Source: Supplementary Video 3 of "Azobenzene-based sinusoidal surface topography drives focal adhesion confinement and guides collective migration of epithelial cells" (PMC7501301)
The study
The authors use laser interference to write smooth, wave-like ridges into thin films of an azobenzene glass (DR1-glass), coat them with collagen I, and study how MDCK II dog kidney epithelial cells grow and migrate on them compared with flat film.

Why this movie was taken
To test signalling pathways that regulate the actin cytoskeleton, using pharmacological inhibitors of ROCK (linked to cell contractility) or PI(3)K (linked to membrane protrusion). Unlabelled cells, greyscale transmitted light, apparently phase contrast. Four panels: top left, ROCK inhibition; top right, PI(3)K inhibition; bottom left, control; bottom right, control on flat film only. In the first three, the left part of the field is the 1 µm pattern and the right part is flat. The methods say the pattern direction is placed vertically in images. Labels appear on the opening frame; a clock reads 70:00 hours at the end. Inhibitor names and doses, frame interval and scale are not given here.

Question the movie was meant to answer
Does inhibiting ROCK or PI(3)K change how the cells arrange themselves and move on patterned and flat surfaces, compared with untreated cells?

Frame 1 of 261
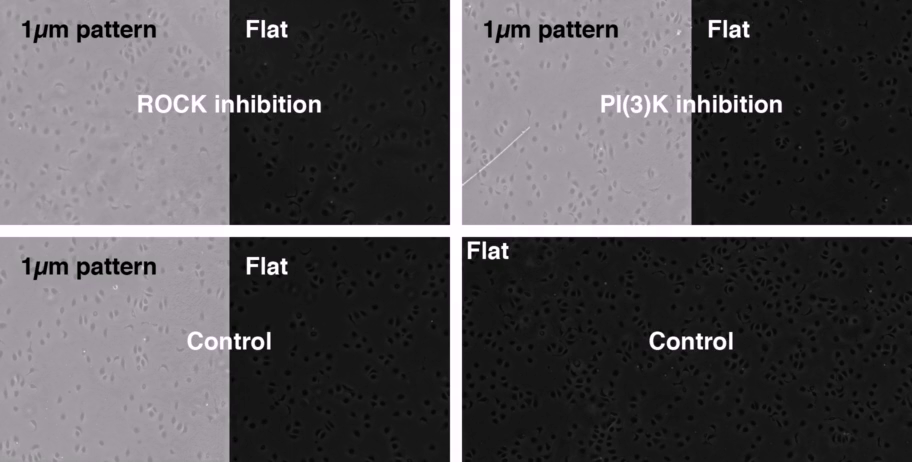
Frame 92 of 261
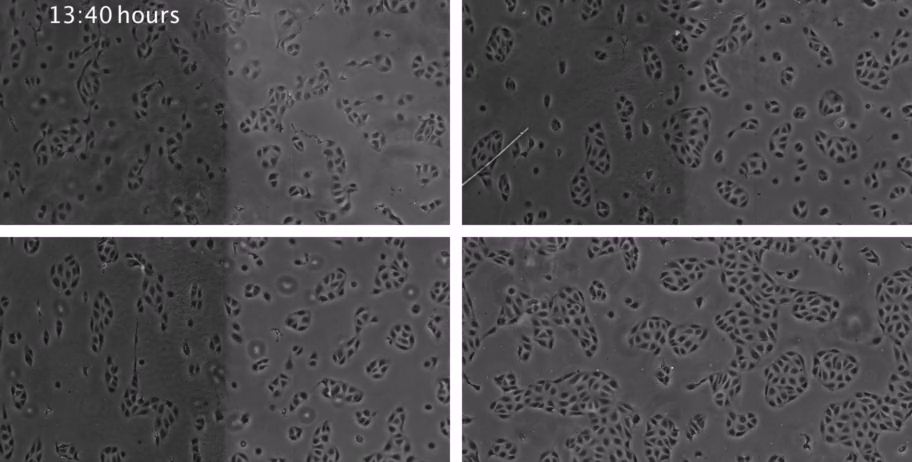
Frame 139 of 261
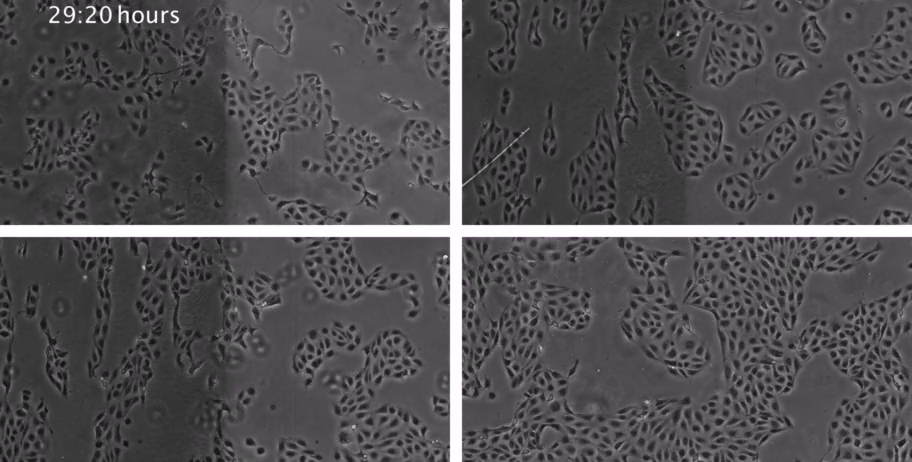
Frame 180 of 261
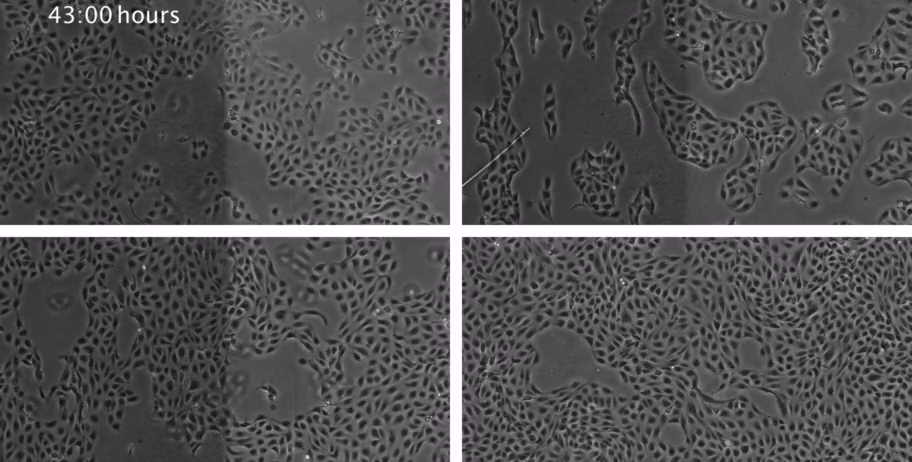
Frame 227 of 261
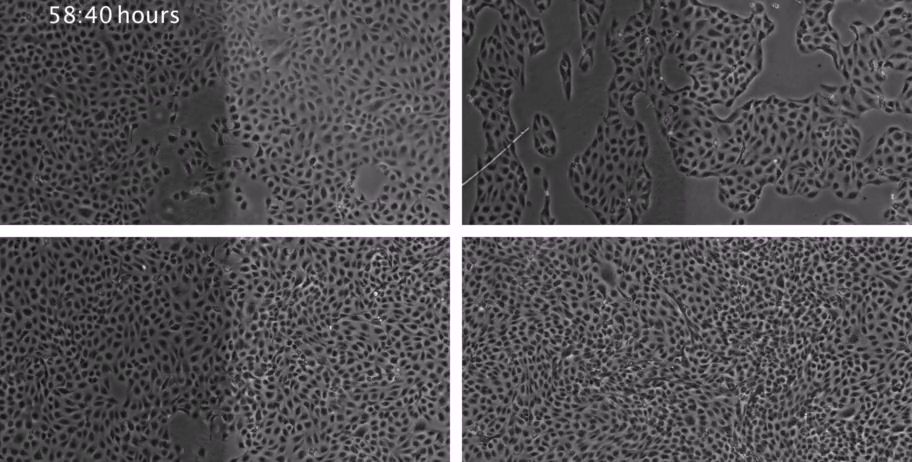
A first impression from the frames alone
A round island assembled on ridges later narrows into a strand along them: collective alignment follows compaction. Seen: oval single cells already lie along the ridges at the start. At about 10:20 to 13:40 one group of roughly ten cells is nevertheless a nearly round, smooth island. By 15:20 it is oval, by 18:00 narrow, and by 20:20 to 22:40 it is a slender strand along the ridges, with little sign of cell gain. Inference: the ridge response may have two stages. Cohesion and edge tension first override single-cell guidance, then the group yields once junctional tension or adhesions reorganise along the ridges. The notes describe elongated islands and strands but not this round-to-strand conversion. Alternatives are pulling by neighbouring groups or fusion with cells above and below.

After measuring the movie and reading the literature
Round cell island on ridges becomes a strand
On finely ridged film one round island of about ten kidney cells drew itself out along the ridges before touching another group, and in both untreated ridged fields cells in islands were at first less aligned with the ridges than single cells, with the gap closing by about 20 hours in only one of them.

What cannot be tested comes first. Nothing in this movie labels junctions, tension or adhesions, so the proposed cause is open. The supplementary figure that plots this experiment, S7c, could not be displayed.

The event itself is real, once. An irregular cluster on the untreated ridges closed into a nearly round island of about ten cells, kept that form from 9.7 to 13.7 h, and then lengthened along the ridges, reaching an aspect ratio of 1.9 by 15.7 h with 9-11 cells throughout. Later ratios are inflated by an out-of-focus ring. One cell joined from below, but space around the island was clear when it began to lengthen, and it reached the edge of view only at 19 h. Fusion did not start the change.

A general round-then-strand sequence is not supported. Only 12-30% of ridge islands were near-round at 8-14 h. Of two round islands tracked on these ridges, one became a strand and one an oval that later shortened; in Video 2 none of two became a lasting strand. Round islands on flat film elongate as well.

Cell alignment gives a better-supported, narrower result. In both untreated ridged fields, cells in islands were less ridge-aligned than single cells. Cells at an island's rim follow its outline, which alone would lower the score, so I fitted that part out. The deficit remained: 0.36-0.49 for control islands at 8-14 h against 0.81-0.95 for single cells. Control islands then rose to 0.68 at 20 h, level with single cells; Video 2 islands rose from 0.19-0.31 at 10-12 h to 0.40-0.43 but stayed below single cells at 0.63-0.64; flat islands stayed near zero. Several intervals overlap, control single cells also became fewer and less aligned late on, and the PI(3)K-inhibited field showed no clear gap. Apart from one island, these are populations, not the same islands followed. My earlier Video 2 value near zero depended on threshold and is withdrawn.

The paper describes early alignment, elongated colonies at 24 h and falling coherency, and its Fig. 2c plots an unremarked dip and rebound for the 1 um pattern. It also reports that guidance persists without junctions, which counts against cohesion as the controlling factor.

The nearest paper opened shows that cell contacts weaken ridge guidance in carcinoma clusters. What remains new is the same gap in normal islands and its narrowing over hours. I rate it a new case of a known kind.

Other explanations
1. Spontaneous elongation of small MDCK colonies, the ridges only setting the axis (PMC7850623). For: in the control, 3 of 4 round flat islands also exceeded AR 2, 1 of them near vertical; on control ridges 2 of 2, both near vertical. Against: on this ridged half the population drifts along the ridges. Numbers too small to decide. 0.25; compatible with the main account.
2. Pulling by or fusion with neighbours. For: one cell joined; top leaves view at 19 h. Against: AR 1.9 by 15.7 h in clear space, count 9-11. 0.05 for onset; likely for the thin bridge after 21 h.
3. Random shape fluctuation. For: one complete example, and by eye a group near x 155, y 285 went the other way, band to rounder oval, over frames 89-112. Against: population elongation in the same field. 0.3 for this single shape event.
4. Geometry: edge cells lie along the outline, so round islands score low. For: edge cells do follow the outline on ridges and flat (0.28-0.47 and 0.29-0.49). Tested: after fitting it out, the island deficit and the rise remain, slightly smaller. 0.15 as a full explanation.
5. Sorting: well-aligned single cells may be those that have not met others, or dense spots may align less. Not tested; 0.25.
6. Drift, splice: no sign. Below 0.05. An unrecorded medium change cannot be excluded.

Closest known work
Nearest: PMC5394287 (opened, passages). On aligned ridges single KPC carcinoma cells are highly oriented, clustered cells much more random; calcium chelation, TGF-beta or E-cadherin blocking restores alignment. Same: the single-versus-cluster gap. Left as new: it is seen here in normal MDCK islands, and island alignment rises over hours without dispersal.
PMC11699613 (opened, passages): states that epithelial clusters respond less to topography than single cells; breast cancer lines on fibres.
PMC7850623 (opened, passages): circular MDCK colonies elongate spontaneously; no ridges.
PMC3504005 (opened, passages): corneal sheets elongate along silk grooves; border cells elongate, central cells less affected.
PMC4962098 (opened, passages): guidance cues enhance collective migration; no island conversion in the passages read.
PMC7501301: the source paper.

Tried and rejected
All ridge islands first round up: rejected (12-30% near-round). Stricter mask of the focal island: fragmented. Median AR of whole islands: noisy. Tracking round islands: only 2 per ridged field, no rate possible. Video 2 island shape: no trend along ridges, overlay and dots contaminate outlines. Edge versus interior cells: too few interior cells. First Video 2 values near zero at 9-11 h proved threshold-dependent: 0.14-0.19 for edge cells at a lower threshold and 0.19-0.32 raw at 10-12 h, so 'near zero' is withdrawn. At 16 h control singles were at or below islands (0.46-0.52 against 0.54-0.65, about 12 singles). PI(3)K field: no gap beyond error; its corrected island value fell to 0.17 at 14 h and rose to 0.58 at 22 h, but singles were low too. ROCK ridge: singles and islands similarly low; contrast weak.

